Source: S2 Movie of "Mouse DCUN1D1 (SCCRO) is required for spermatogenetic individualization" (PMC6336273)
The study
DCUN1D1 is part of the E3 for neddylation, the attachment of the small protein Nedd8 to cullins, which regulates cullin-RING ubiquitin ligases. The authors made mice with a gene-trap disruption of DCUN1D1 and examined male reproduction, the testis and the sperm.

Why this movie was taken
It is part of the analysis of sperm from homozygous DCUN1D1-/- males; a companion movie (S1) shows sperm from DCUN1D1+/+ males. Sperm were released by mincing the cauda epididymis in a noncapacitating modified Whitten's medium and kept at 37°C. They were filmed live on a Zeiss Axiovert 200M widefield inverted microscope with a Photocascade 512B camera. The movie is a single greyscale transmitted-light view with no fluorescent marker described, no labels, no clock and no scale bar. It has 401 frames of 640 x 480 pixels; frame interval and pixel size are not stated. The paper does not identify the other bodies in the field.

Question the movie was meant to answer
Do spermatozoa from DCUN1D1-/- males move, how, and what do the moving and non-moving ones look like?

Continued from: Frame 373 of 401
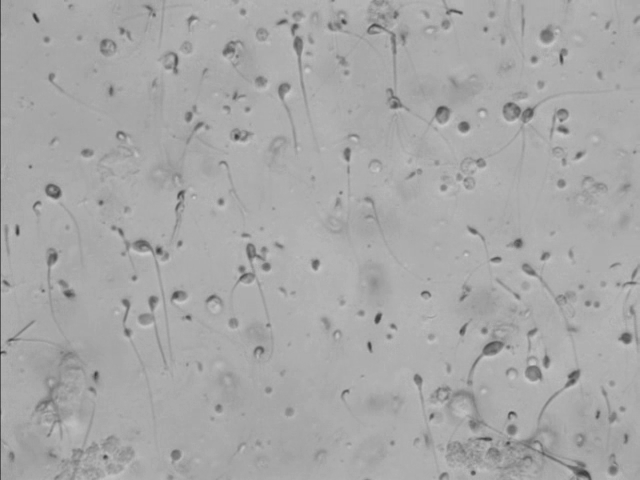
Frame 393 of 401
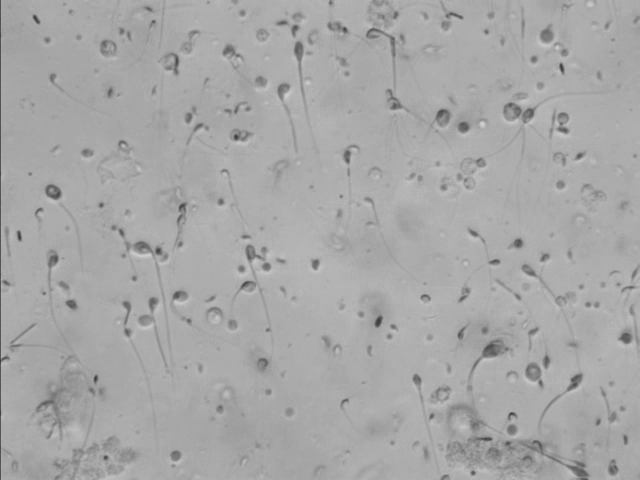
The mutant sperm stay non-propulsive almost to the end of the recording, and the current keeps making and unmaking apparent head shapes. At mid-field, a small crescent drifts onto the narrow head of the long-tailed sperm, which now seems hooked although its straight tail has not moved: overlap can mimic a hook as well as hide one. The folded loop likewise slides over the large oval head, making it look streaked and irregular, while that cell's flagellum keeps its bend and the sphere slips farther along it.

The twitching sperm has settled, its tail now leaving the head in a smooth curve opposite to its earlier arch, with only slight jitter.

Of a second pair of dark bars, near mid-field, one turns into a paler, curved sliver while its neighbour stays dark. A thin, flattened body rolling from edge-on would do this, so it is probably a detached head or fragment; no tail is visible. The hooked sperm farther down-current from the oval-headed one moves on and closes to a ring under a passing haze.

No flagellum shows a travelling wave, so lack of progressive swimming is well supported here, but its cause is not.

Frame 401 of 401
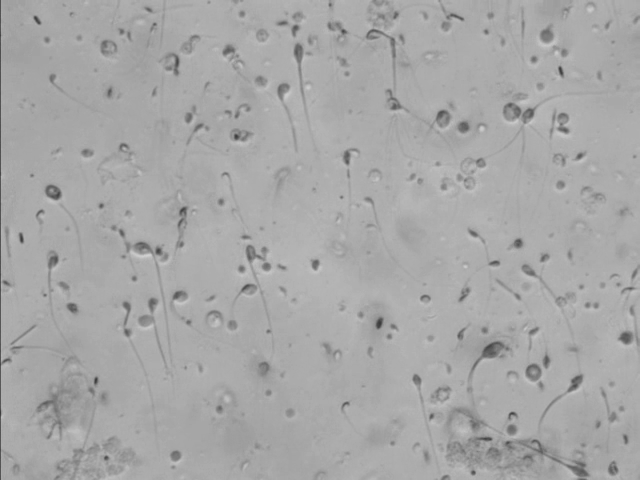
The mutant sperm end the recording almost as passive as they began: over these last few frames only drift and slight tilting continue. The ring-shaped head far down-current slides a little farther and fills into a dark, compact spot, as a tilting or defocusing hook would. The oval-headed sperm, now well past the head it crossed, keeps its curved tail. The crescent stays over the long-tailed sperm's head, and the large oval-headed and splayed-tail cells keep their flagellar curves.

Across the movie, tailed cells with varied head outlines, some only apparent, fail to swim, and none shows a clear travelling bend. One small sperm twitched and crept sideways without swimming away, which hints that weak flagellar activity survives in at least one cell. Long flagella and a probable midpiece make gross tail loss an unlikely general explanation. Losing DCUN1D1 could have impaired axoneme assembly during spermiogenesis, but ATP shortage or cell death would look the same here in the still cells; telling them apart needs viability, ATP and ultrastructure tests.

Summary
A competent mouse sperm swims when dynein slides axonemal microtubules and sends bends down its flagellum. None of these DCUN1D1-/- sperm visibly swam. At frame 1 the epididymal contents were mixed: tailed cells with hooked, oval, round or knobbed heads, one cell with splayed tails, and many free spheres, fragments and clumps. From frames 30 to 401 nearly all flagella kept their curves while a shared current carried loose bodies and turned tethered heads. One sperm entered tail-first by frame 81 and had crossed a looped body by 160.

One small sperm was different. Its round head jerked to and fro between successive frames, by up to about a quarter of a head width, most strongly between about frames 120 and 320, and crept more than two head widths sideways (frames 105–219) while its tail slowly changed curve. Feeble flagellar activity is the likelier reading; a loosely held cell swinging about a snagged tail is possible.

The large oval-headed sperm slipped tail-first overall, mostly before frame 219. Loose bodies drifted only slightly more slowly late in the movie, so firmer sticking explains its slowing better than a fading flow. Overlap often mimicked shape change: an oval head crossed its neighbour without changing form (frames 219–353), and a folded cell passed between two heads (103–141). Some apparent fragments proved to have tails. The frame interval is unknown, so I give no speeds.

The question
The movie answers this largely. No sperm in view swims progressively, no flagellum shows a travelling bend, and a search of every frame found one twitching cell. In the companion DCUN1D1+/+ movie many sperm beat and move between frames: adjacent frames correlate at about 0.77, against 0.99 here. The magnifications seem to differ and the intervals are unknown, so this supports a motility difference without measuring it. Nonswimmers include hooked, oval, rounded and large heads, with tails from short-looking to long; the twitching cell has a small round-to-hooked head and a full tail. With one such cell, moving and non-moving forms cannot be compared, and tilt, overlap and focus alter many outlines (frames 141–401). The movie cannot show why the others are still or whether they are alive.

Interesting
1. One head bears several tails throughout (frames 1–401), and another body near the top edge seems to fan out fine filaments (from about frame 90). Failed spermatid separation, extra centrioles, frayed axonemes or simple sticking could do this. I am moderately sure of the first appearance and unsure of the second. DNA, centriole and acetylated-tubulin staining with electron microscopy would distinguish them.

2. Many round bodies and granular clumps accompany the sperm. They could be prematurely shed germ cells, residual cytoplasm or debris from mincing. Their presence is certain, their identity is not. Germ-cell markers, DNA staining and counts against wild-type littermates would help.

3. One sperm twitches among many still ones. It could be a less affected cell, a dying one, or a passive cell tugged by flow. That its head jerks more than other bodies is measured; that dynein drives it is a guess. Filming at a known, higher frame rate, with a viability dye and added ATP on demembranated sperm, would test it.

